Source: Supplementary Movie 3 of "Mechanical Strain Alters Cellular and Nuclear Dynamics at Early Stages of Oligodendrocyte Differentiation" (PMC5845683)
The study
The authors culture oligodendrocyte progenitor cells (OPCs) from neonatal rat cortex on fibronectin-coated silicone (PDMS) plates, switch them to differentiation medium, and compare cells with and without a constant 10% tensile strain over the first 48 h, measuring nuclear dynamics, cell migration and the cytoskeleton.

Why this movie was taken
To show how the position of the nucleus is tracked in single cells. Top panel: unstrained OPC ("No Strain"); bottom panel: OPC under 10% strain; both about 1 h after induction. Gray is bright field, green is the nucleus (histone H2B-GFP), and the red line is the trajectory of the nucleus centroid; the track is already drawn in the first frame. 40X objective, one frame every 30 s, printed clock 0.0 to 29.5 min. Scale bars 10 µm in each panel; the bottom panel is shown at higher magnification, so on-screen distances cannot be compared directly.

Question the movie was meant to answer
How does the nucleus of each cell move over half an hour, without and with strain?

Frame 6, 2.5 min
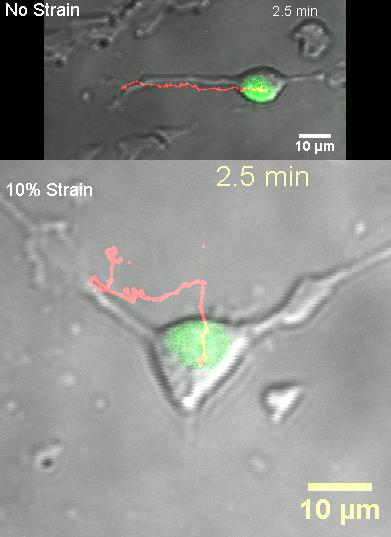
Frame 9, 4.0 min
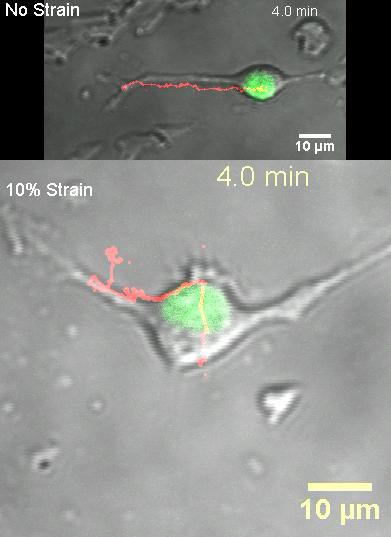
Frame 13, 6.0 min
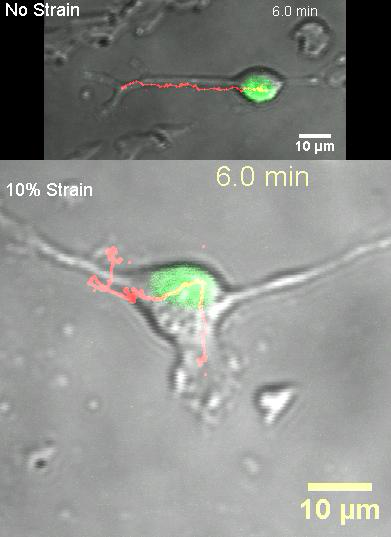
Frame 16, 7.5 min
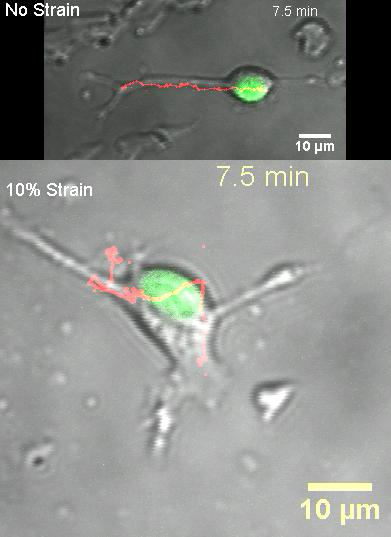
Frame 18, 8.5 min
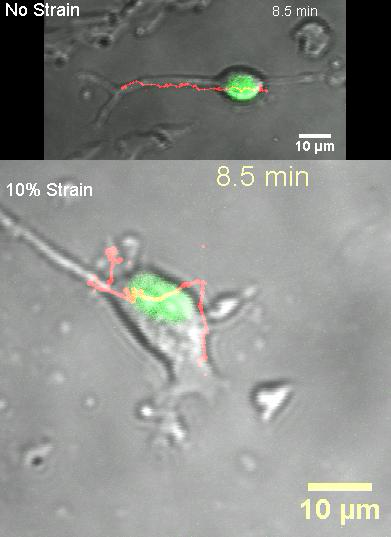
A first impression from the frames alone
The retracted rear becomes a protrusive front within minutes and regrows in the sector it had left. Seen: the rear process collapses by 2.5 min, leaving a blunt point with a faint wisp beyond it. At 5.5-6.5 min a ruffling protrusion bursts from that side over roughly the same substrate, collapses near 8.5 min, then becomes a slender process by 9.0 min that lasts to the end in altered form. Known: retraction fibers can guide re-spreading in other adherent cells. Inference: fibers or adhesion remnants may have given regrowth a ready track, or stored membrane and released actin may simply have been reused. Rapid loss and recovery of rear identity is unexpected for a cell with stable polarity.

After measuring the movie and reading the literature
Brain precursor cell regrows lost arm nearby
A stretched myelin-precursor cell snapped back one of its arms and pushed out new membrane from the same side about three minutes later, but the outer part of the new arm took a different line, and another lost arm of the same cell was not replaced.

The decisive test, whether fibres guided regrowth, cannot be run on this movie. My texture measure did not pick out remnants that I can see by eye beside the same cell, so its negative result carries little weight. Cause is untested; what follows is about where and when.

Oligodendrocyte progenitors put out and take back thin arms. The first reader saw a strained cell lose its lower arm and push out membrane from the same side, and suggested leftover fibres gave a track.

The event is real, once in one cell. The field drifts about 5 µm, so positions were measured against a fixed particle. The tip withdrew 11.6 µm in one 30 s frame and the nucleus moved 9.6 µm the other way over the next 2.5 min. Ruffles appeared on the lower edge at 5.5 min and a slender arm by about 9 min. 'Collapse' at 8.5 min overstates a remodelling of the sheet.

Two results favour the reader: early regrowth overlaps the old footprint better than most rotations (rank 1-4 of 36), and the base of the later arm crosses the old line. Against it, the outer arm runs 3-7 µm aside and the rank falls to 6-13. Only 1 of 3 arm losses followed in this movie was replaced in its sector. The strained cell's right arm was not replaced along its track in 15 of 15 later frames sampled, though the cell was moving away; the unstrained rear arm was not replaced either.

The rear did not become a migratory front: the nucleus shifted 3 µm down and 6 µm left during regrowth, then left and up. The cell began with three arms and no single clear rear. Ruffles appeared at the top before the lower edge, and later at other edges. I infer ordinary turnover, with freed material re-spreading at unoccupied edges.

One strained cell in Movie 2 grew a stub on the side of a lost arm, more slowly and at a different angle. Movie 4 gave no clear example in the cells enlarged. Neither was counted, so nothing can be said about strain.

The paper uses this cell for nuclear tracking; Fig. S7 prints it at 0, 5, 20 and 29.5 min and skips the regrowth. Figs 2, 3, S5 and S6 do not plot regrowth. The nearest opened precedent is continual extension and retraction in OPC-like cells. What remains new is one timed example.

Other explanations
1. Fibres or adhesion remnants guide regrowth (about 0.15). For: brief wisp at frames 5-6; spike close to the old axis at frames 16-18; early overlap rank 1-4 of 36. Against: outer process 3-7 µm off the line; the right process, lost at frames 15-19 and leaving visible remnants, was not replaced along its track in any of 15 frames sampled from 20 to 60 (0 bright-texture pixels). The cell moved left meanwhile, which weakens that comparison. Not excluded, because the fibre test failed its positive control.
2. Local memory or reuse of membrane and actin at the retraction base (about 0.12). For: same side, 3 min delay, slower same-side case in Movie 2. Against: right process and unstrained rear. No molecular channel.
3. True front-rear reversal (about 0.02). Nucleus does not follow; no single clear rear at the start.
4. Artefact (about 0.01). Drift is real and corrected; the membrane changes are plain. Only the wisp could be optical.
5. Strain as cause: cannot tell, one cell per condition.

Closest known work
Nearest: PMC3267745 (opened, passages): OPC-like cells continually extend and retract processes, imaged every 4 min. Same turnover; differs in having axons and no track analysis.
PMC5845683 (source, opened): strained OPCs in proliferation medium extend and retract processes more often; different medium, site not examined.
PMC3676349 (opened, passages): mature oligodendrocytes regrow processes after cutting or NMDA, over 8-36 h; differs in injury, maturity and timescale.
PMC8257581 (opened, passages): motile cells leave long-lived footprints that bias later polarity; precedent for guidance, other cells on patterned substrates, not shown here.
PMC7380942 (opened, passages): GTPase waves reach the rear before retraction; no OPCs.
PMC3648797 (opened, passages): soma swelling before OPC movement; different phenomenon.
PMC12113259 (abstract only): one RhoA activator can drive protrusion or retraction.
Left as new: one timed example of same-sector regrowth 3 min after a snap retraction.

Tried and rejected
Fibre detection by texture: after the first version seemed to show no fibre, a parallel-line null was run. The visible right-hand remnants were not separated from neighbouring lines either, so my earlier reading of the weak right-side rise as a positive control is withdrawn. Uncorrected positions: rejected, 5 µm drift. Two of four small specks tracked poorly and were not used. Rotation test: same sector early, not same track later; descriptive, one event. Ring profile: cannot separate body edge from protrusions over 0-210°, so it supports only the upper protrusions. Polarity reversal: rejected from nucleus motion. Not run: systematic count of retractions and regrowth in Movies 2 and 4, membrane, actin or adhesion imaging, fibre ablation. Searches on retraction-fibre-guided re-spreading gave no direct OPC match.

